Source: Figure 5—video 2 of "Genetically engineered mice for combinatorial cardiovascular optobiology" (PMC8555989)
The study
The authors made 21 mouse lines that carry either light-activated proteins (effectors) or calcium sensors in chosen cell types, mainly of the heart and blood vessels, and tested whether these proteins work.

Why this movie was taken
It is a functional test of the Acta2BAC-CatCh2_IRES_lacZ line, in which smooth muscle carries CatCh2, a light-activated, calcium-permeant membrane channel. An artery (the methods describe mid cerebral or mesenteric arteries) was removed, cannulated on glass pipettes, pressurized, kept in the dark or red light, then stimulated with blue light (473 nm in the methods). Diameter was measured from such image stacks by edge detection. There is one panel, in false colour on black; neither the imaged signal nor the colour scale is explained, and the two upright bands are not labelled. The printed clock runs from 00:00 to 29:52, units not stated. The time of the light and a scale bar are not given. The file was matched by its caption and number; no label in the frames shown confirms the line.

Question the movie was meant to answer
Does the diameter of the artery change when CatCh2 in its smooth muscle is activated by light, and if so how and how fast?

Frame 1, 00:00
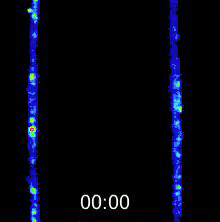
The artery is an isolated, pressurized tube whose two walls, cut in optical profile, are most likely the two upright bands, with the lumen as the dark space between them. In small arteries, smooth muscle cells wrap around the circumference, so their shortening narrows the lumen. Luminal pressure stretches them, and in many such vessels this depolarizes the membrane, opens voltage-gated calcium channels and sets a resting myogenic tone. Calcium binds calmodulin, which activates myosin light-chain kinase, and phosphorylated myosin then pulls on actin.

CatCh2 should let blue light enter this pathway directly: the open channel admits cations including calcium, and the depolarization should recruit voltage-gated channels too. The experiment asks whether that is enough to constrict the vessel without an agonist or nerve.

At 00:00 the artery is open, with nearly parallel walls, each only about a fifteenth as thick as the lumen is wide, and no local constriction. That fits a pressurized vessel before stimulation, but one frame cannot show how much tone it already holds or whether the light is on. The bright spots along the walls may be smooth muscle cells seen end-on or simply denser wall structure; with the signal undefined, they cannot be read as calcium.

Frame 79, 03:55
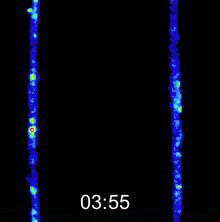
The artery holds its diameter: both walls stay in place from 00:00 to 03:55, with no narrowing, widening or local constriction beyond edge flicker. Wall tension is therefore balancing luminal pressure, through passive stretch of elastin and collagen plus whatever tone the smooth muscle holds. This steadiness does not reveal how large that tone is. There is also no visible vasomotion, the rhythmic calcium-driven contraction seen in some isolated arteries, so a later sustained change would stand out from this baseline.

The simplest reading is that CatCh2 is still closed because blue light has not been given. Without the light timing, however, an ineffective stimulus cannot be excluded.

The main bright spots keep their positions along both walls, with only slight flicker. This favours fixed wall structure over travelling calcium waves, though it does not establish what the signal is.

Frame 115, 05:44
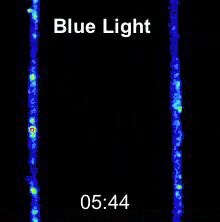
The artery is now marked as stimulated, but it has not yet responded: the "Blue Light" label first appears between 05:25 and 05:44, while both walls stay where they were and the lumen keeps its width. If the label marks light onset, the long steady period was an unstimulated baseline, which removes the earlier worry about an ineffective stimulus. Any later narrowing can be compared with this vessel's own resting diameter.

An unchanged diameter right at onset does not mean CatCh2 has failed. Channels of this family open within milliseconds, but smooth muscle shortens more slowly, because calcium must rise, activate myosin light-chain kinase and phosphorylate enough myosin before slow cross-bridges can work against luminal pressure. That delay is known from other work. Here, the exact time since the light came on is unknown, so neither channel opening nor calcium entry can be inferred yet.

The bright wall spots also keep their places, which again suggests fixed structure.

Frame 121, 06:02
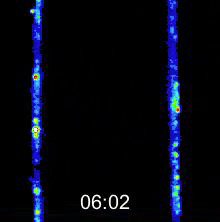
The artery has begun to constrict: both walls move inward along the whole visible segment between 05:44 and 06:02, narrowing the tube by roughly 4%. Because the walls approach each other, the vessel is not simply drifting sideways. Its bright wall spots keep their positions along the length, so the movement is radial, as expected when circumferential smooth muscle shortens.

After the long stable baseline, this timing fits CatCh2 activation. Calcium entry and depolarization have probably engaged myosin strongly enough to start overcoming luminal pressure, although neither is measured here. The nearly uniform narrowing (about 3-4.5% everywhere) suggests that muscle cells along the segment were recruited together, probably by broad illumination, with gap-junction coupling possibly contributing.

The "Blue Light" label is gone by 06:02, so it occupied a single sampled image. If it marked a brief pulse, contraction may outlast the light through remaining calcium and phosphorylated myosin; it may equally mark only the onset. Both walls brighten along most of their length in the same step, and one short stretch of wall breaks up. Wall compaction, altered focus or the stimulating light itself could do this, and with no calcium sensor in this line's name it cannot be read as calcium.

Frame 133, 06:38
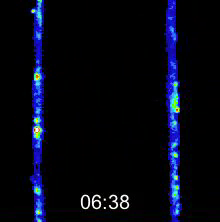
The artery goes on constricting, but much more slowly. Both walls creep inward by about another 1-1.5% of the diameter between 06:02 and 06:38, compared with roughly 4% in the preceding, shorter interval. Wall landmarks on both sides shift toward the lumen yet keep their places along the vessel, so this is still radial shortening of circumferential muscle, with no local spasm or relaxation.

The "Blue Light" label remains absent. If the light really is off, CatCh2 should have closed almost at once, and contraction would be carried by slower downstream steps: calcium not yet cleared, voltage-gated entry, or myosin that stays phosphorylated until its phosphatase acts. In other work, though, mouse aortic rings with a related channel in smooth muscle began to relax as soon as light was removed (PMC5979753). Continued narrowing here therefore leans toward a label that marks only light onset, with channel current still flowing. The fast step followed by a slow one also matches those rings, whose tension rose with a component of a few seconds and another of about two minutes under sustained light.

The wall spots do not brighten further as the vessel narrows, and some dim slightly, so their intensity does not track contraction.

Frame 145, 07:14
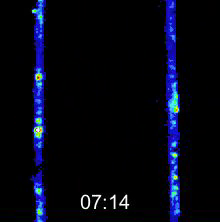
The artery keeps constricting at a slow, steady pace: between 06:38 and 07:14 its opposite walls approach each other by roughly another 1-1.5% of the diameter, at about the same rate as in the preceding interval. The response now looks like a fast initial shortening followed by a slow creep, with no relaxation yet and no sign that muscle force has reached a new balance with pressure.

A creep like this is plausible if smooth muscle is still being activated. Phosphorylated myosin cycles slowly, and voltage-gated calcium entry or Rho-kinase inhibition of myosin phosphatase could maintain force. Narrowing also lowers the wall tension needed to hold a given pressure (Laplace's law), so even constant muscle force could allow further shortening. None of these is measured here.

The short stretch of one wall that broke up when constriction began is faded again, but its neighbouring parts stay aligned, so this is probably lost contrast or focus as the wall moves rather than a tear.

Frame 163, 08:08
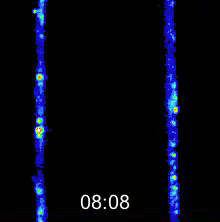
The artery is still constricting, but probably more slowly. Matching wall landmarks approach each other by about another 1.4% of the diameter between 07:14 and 08:08, a similar gain to before over a longer interval. The movement is gradual, shared by both walls and close to the image's resolution, so the slowing is tentative. Total narrowing is now roughly 8%, with no relaxation or oscillation.

Smooth muscle activation must therefore still be enough to resist re-expansion by luminal pressure. If the clock reads minutes and seconds, the vessel has kept narrowing for about two minutes since the "Blue Light" label disappeared. A single brief calcium pulse would probably have been cleared by now, so sustained entry, slow myosin dephosphorylation or light that is still on becomes more likely; the movie cannot separate these.

The faded wall stretch has partly filled in and stays aligned as the vessel narrows, which supports lost contrast rather than a tear.

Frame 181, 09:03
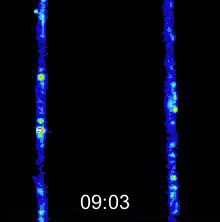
The artery is still slowly constricting, so its smooth muscle remains active enough to keep gaining on luminal pressure. Matching wall landmarks come closer by roughly another 1.2% of the diameter between 08:08 and 09:03, bringing total narrowing to about 9%. That is close to the previous interval's rate, so the creep is persisting rather than clearly levelling off. Both walls contribute almost equally in this interval.

Small as it looks, such narrowing matters. The lumen, measured between the inner wall faces, has narrowed a little more than the whole tube, by about 10%; by Poiseuille's law, resistance rises with the inverse fourth power of radius, so flow in a perfused artery would meet roughly half as much resistance again. Both wall bands are also about a tenth thicker than at rest. That is what a wall of constant volume should do when its circumference shortens by about 9% at fixed length, although band thickness depends partly on brightness and is only approximate.

The faded wall stretch is ragged again, so its earlier partial filling was probably contrast flicker rather than a structural change.

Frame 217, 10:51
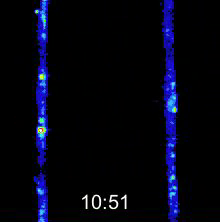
The artery's constriction is now levelling off. Matching landmarks on the two walls approach by only about 0.9% of the diameter between 09:03 and 10:51, less than in the previous interval although this one is twice as long, and nearly all of it comes before about 10:15. Total narrowing is about 10%, with no relaxation, oscillation or local spasm. One end of the segment has narrowed somewhat less than the rest, by about 8%.

The smooth muscle is probably nearing a balance between active force and luminal pressure. The slow phase since 06:02 has flattened smoothly, with a time constant of about two minutes if the clock reads minutes and seconds, close to the slow component reported for light-driven tension in mouse aortic rings carrying a related channel (PMC5979753). Steady calcium entry with muscle at its new equilibrium length would give this. Falling calcium with slowly detaching cross-bridges, the "latch" state that holds force cheaply in other smooth muscle, would look much the same. The "Blue Light" label is still absent, but whether CatCh2 is closed remains unknown. Re-expansion would be the first visible sign that relaxation has overtaken contraction.

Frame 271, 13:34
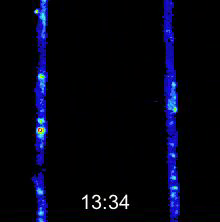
The artery has stopped constricting and begun to relax. Its diameter holds within a fraction of a percent from 10:51 to about 12:40; then, from about 12:58, matching landmarks on the two walls draw steadily apart in each successive image, by roughly 1% of the diameter by 13:34. Both walls move outward, which argues against sideways drift. About 9% narrowing remains.

Relaxation is graded along the vessel: one end, the one that had narrowed least, has widened by about 1.5%, the opposite end by only about 0.5%. Muscle at the first end may be losing force sooner, or may have been less strongly activated by light.

The plateau means muscle force and luminal pressure were roughly balanced. Force is now probably declining as pumps and exchangers clear calcium and myosin phosphatase outpaces the kinase, letting pressure stretch the wall again. The turn comes about seven clock minutes after the light label, with nothing in the movie to mark it. Light being switched off around now would explain it simply; adaptation during continued illumination, or slow decay after an earlier pulse, could look similar.

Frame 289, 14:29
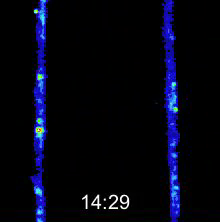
The artery is relaxing: its walls move apart by roughly another 1% of the diameter between 13:34 and 14:29, spread evenly through the interval. Bright landmarks on both walls shift outward while keeping their places along the vessel, so the widening is radial. About 8% narrowing remains. The end that began to relax first keeps leading, and has given back more than a quarter of its constriction while the opposite end has lost little.

Luminal pressure, helped by elastic recoil, is now stretching the muscle back as its active force falls. Probably calcium is being pumped out or back into stores, and myosin phosphatase is outpacing the kinase. As the vessel widens, wall tension rises at a given pressure (Laplace's law), so a modest loss of force could keep expansion going.

Reversal favours a regulated contraction over irreversible light damage, though full recovery is still to be shown. It fits a finished light stimulus, but desensitization or adaptation under continued light remains possible.

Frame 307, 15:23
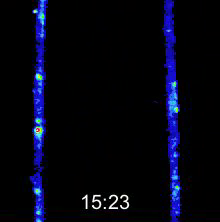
The artery keeps relaxing, slightly faster than before: matching landmarks on both walls move outward, widening it by about another 1.2% of the diameter between 14:29 and 15:23 and leaving roughly 6.5% narrowing. Smooth muscle force is thus still falling and letting luminal pressure stretch the circumference back. The end that led is now close to half recovered, whereas the opposite end still holds about four-fifths of its constriction.

This return is much slower than the initial constriction, which covered about 4% in a shorter interval. The asymmetry is plausible: CatCh2 and voltage-gated channels can admit calcium quickly, whereas relaxation awaits calcium clearance, myosin dephosphorylation and slow cross-bridge detachment. Viscous resistance in the wall may slow it further. Which step limits the rate cannot be seen here.

Several wall spots brighten slightly as the artery widens, having also brightened when constriction began. Their intensity therefore does not follow muscle activation, which further weakens any reading of them as calcium.

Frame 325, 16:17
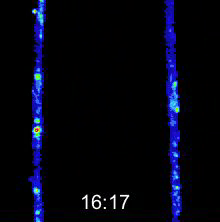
The artery has now undone about half of its constriction. Matching landmarks on both walls move apart gradually by roughly another 1.4% of the diameter between 15:23 and 16:17, leaving about 5% narrowing from a peak near 10%. Recovery is uneven along the vessel: one end retains about two-thirds of its constriction, the other only about one-third.

Widening has quickened a little since it began near 12:58 and has not yet slowed. If the muscle were passively yielding after one abrupt loss of force, re-expansion should be fastest at the start. The gradual onset instead suggests that active force declined progressively, probably as myosin was dephosphorylated and slow cross-bridges detached, with rising wall tension helping to stretch the cells. Staggered relaxation along the segment would also round off the start of the averaged curve.

By the inverse fourth-power law applied to the lumen, added resistance in a perfused artery would fall from about 60% at peak to under 30%. The continuing return strengthens the case for a reversible contraction, although the baseline has not yet been reached.

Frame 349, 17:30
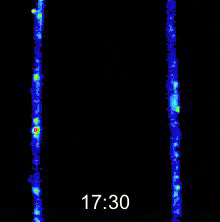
The artery is still relaxing, but more slowly. Matching landmarks on both walls move outward, widening it by about another 1.1% of the diameter between 16:17 and 17:30. That is less than in the preceding interval although this one is longer, and it leaves roughly 4% narrowing. The widening is gradual, with no renewed constriction or rhythmic contraction.

A slowing return is what a muscle approaching its pre-stimulus tone would show. Fewer phosphorylated, force-bearing cross-bridges probably remain to be lost. As the circumference lengthens, elastin and collagen should also take up more of the wall tension, so each further loss of muscle force yields less widening. A slowing curve therefore cannot by itself separate falling muscle force from viscoelastic creep of the wall. If the widening instead stops short of baseline, residual calcium entry or altered tone would become more likely.

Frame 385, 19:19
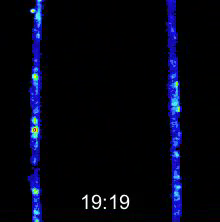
The artery is still relaxing, more slowly again. Matching landmarks on the two walls move apart by about 1.2% of the diameter between 17:30 and 19:19, little more than before despite the longer interval, leaving roughly 3% narrowing. The widening is gradual, with no renewed constriction.

Since about 15:23, the remaining constriction has halved in a little over three clock minutes. A decay in proportion to what is left fits a dwindling pool of attached, phosphorylated cross-bridges, with myosin phosphatase or slow detachment setting the pace, but viscoelastic creep of the wall could give a similar curve. The whole relaxation is thus S-shaped: a gradual start, a steady middle and a slowing tail.

The two ends now converge. The end that relaxed first has little constriction left to lose, while the opposite end still widens about twice as much. The later muscle is evidently following the same course with a delay, not remaining contracted.

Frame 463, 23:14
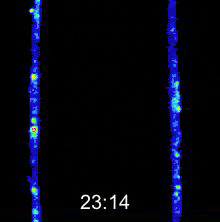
The artery is still relaxing, now very slowly, and is close to its pre-stimulus diameter. Matching landmarks move apart by only about 0.8% of the diameter between 19:19 and 23:14, less than in the previous interval although this one is twice as long. Roughly 2% narrowing remains. Most of the shift is in one wall; the other barely moves, so slight sideways drift may contribute.

The remaining constriction has shrunk by only a little more than a quarter in nearly four clock minutes. The decay described at 19:19 would have more than halved it, so recovery has lengthened into a slower tail. The last activated cross-bridges may be detaching slowly, or the wall may be creeping viscoelastically while a little residual tone settles; these would look the same.

Near-complete recovery makes lasting light damage unlikely: the muscle can evidently switch its force off again. Several wall spots brighten without renewed constriction, so they still do not report contraction.

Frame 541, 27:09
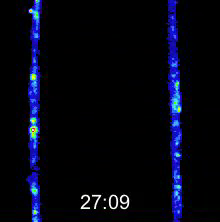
The artery has almost finished relaxing. Matching wall landmarks move apart by only about 0.5% of the diameter between 23:14 and 27:09, roughly half the gain of the previous interval of equal length. About 1.5% narrowing remains, and this change is at the limit of resolution. The shift is mainly in one wall, so slight sideways drift may contribute, and there is no renewed constriction or vasomotion.

Smooth muscle force and elastic wall tension are therefore close to a new balance with luminal pressure. If the muscle is simply losing its last phosphorylated cross-bridges, this is the tail of the decay described at 19:19. A small residual offset would look the same, whether from slow viscoelastic creep of the wall or slightly raised tone, so complete recovery is not yet shown.

The faded stretch of one wall opens into a gap again, but its neighbouring parts stay aligned and the vessel keeps its diameter, so lost contrast remains likelier than damage.

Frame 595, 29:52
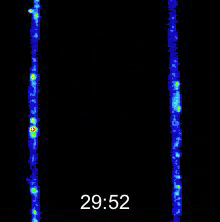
The artery has almost settled. Matching landmarks still drift apart, but only by about 0.4% of the diameter between 27:09 and 29:52, leaving just over 1% narrowing. Muscle force and elastic wall tension thus nearly balance luminal pressure again at close to the original diameter, with no renewed constriction or vasomotion. The faded wall stretch flickers while the diameter barely changes, and it has been most broken while the vessel was narrow, as expected if the moving wall loses contrast rather than being injured.

Over the whole movie, this vessel narrowed within seconds to tens of seconds of the light label (if the clock reads minutes and seconds), reached about 10% in under five minutes, held it for two to three, and then nearly recovered over about seventeen. That fits CatCh2 rapidly starting calcium entry and depolarization, with myosin dephosphorylation and slow cross-bridge detachment probably prolonging the return. A direct blue-light effect is a less likely cause, since light relaxes arteries lacking an introduced opsin in other work (PMC5979753, PMC5290324), but one vessel without a CatCh2-negative control cannot exclude it.

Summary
Circumferential smooth muscle sets the diameter of this isolated artery by pulling against luminal pressure. CatCh2 should let blue light admit calcium and depolarize these cells, activating myosin through calmodulin and myosin light-chain kinase; the movie shows only the mechanical result.

The artery held its diameter from 00:00 to 05:44, when the "Blue Light" label appeared in a single sampled image. Both walls had moved inward by 06:02, narrowing it about 4%. Constriction then crept on, reaching about 5% by 06:38 and about 10% near 10:15 (11% for the lumen), while the walls thickened slightly, as a wall of constant volume should. After a plateau, the artery relaxed from about 12:58, first gradually, then steadily, then more slowly: about 5% narrowing remained at 16:17, 4% at 17:30 and just over 1% at 29:52, still shrinking slightly. One end of the segment recovered before the other. Wall landmarks kept their places along the vessel, so the movement was radial. Calcium clearance, myosin dephosphorylation and slow cross-bridge detachment probably account for the gradual return, but none was measured. Wall brightness jumped at onset but did not follow contraction afterwards and cannot be read as calcium.

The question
The movie answers partly. The change in diameter is clear: the artery constricts within one sampled interval of the light label (05:44 to 06:02), reaches about 10% roughly four and a half clock minutes later, and nearly recovers over the last seventeen. Frames 00:00, 06:38, 10:51, 13:34, 17:30 and 29:52 show the sequence. If the clock reads minutes and seconds, onset took no more than tens of seconds.

The cause is less secure. The timing fits CatCh2 activation, and blue light relaxes arteries without an introduced opsin in other work (PMC5979753, PMC5290324), so light alone is an unlikely constrictor. But there is one stimulus, no CatCh2-negative artery and no calcium measurement. Light duration is also uncertain, because the label could mark a pulse or only its onset.

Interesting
1. The artery constricts in two phases: about two-fifths of the narrowing comes in the first interval, the rest with a time constant of about two minutes (if the clock reads minutes and seconds). Mouse aortic rings with a related channel show a fast component of about 5 seconds and a slow one of about two minutes (PMC5979753). The shape is certain, the mechanism a guess: initial calcium entry may be followed by voltage-gated entry or Rho-kinase-dependent force. Test with nifedipine or a Rho-kinase inhibitor, alongside calcium imaging.

2. Constriction continues for minutes after the label disappears and reverses about seven clock minutes after it. The light may have stayed on until then: in those rings relaxation began as soon as light was removed, and arterioles given a 100-millisecond pulse through another opsin recovered within 30 seconds (PMC9481242). The companion dilation movie also shows its label in one image only, while the response goes on long after. A self-sustaining contraction after a brief pulse remains possible. Record the light, vary pulse length, and measure calcium, membrane potential and myosin light-chain phosphorylation.

3. The artery relaxes in a graded sequence along its length: one end is half recovered near 15:41, the other not until about 18:06, although constriction had been nearly synchronous. The early end also narrowed least, so weaker light, lower CatCh2 expression or stiffer wall there could let it yield first. The gradient is fairly certain, its cause unknown; a sideways shift of the vessel would not produce it. Map CatCh2 and light intensity along the vessel, then repeat with the illumination reversed.

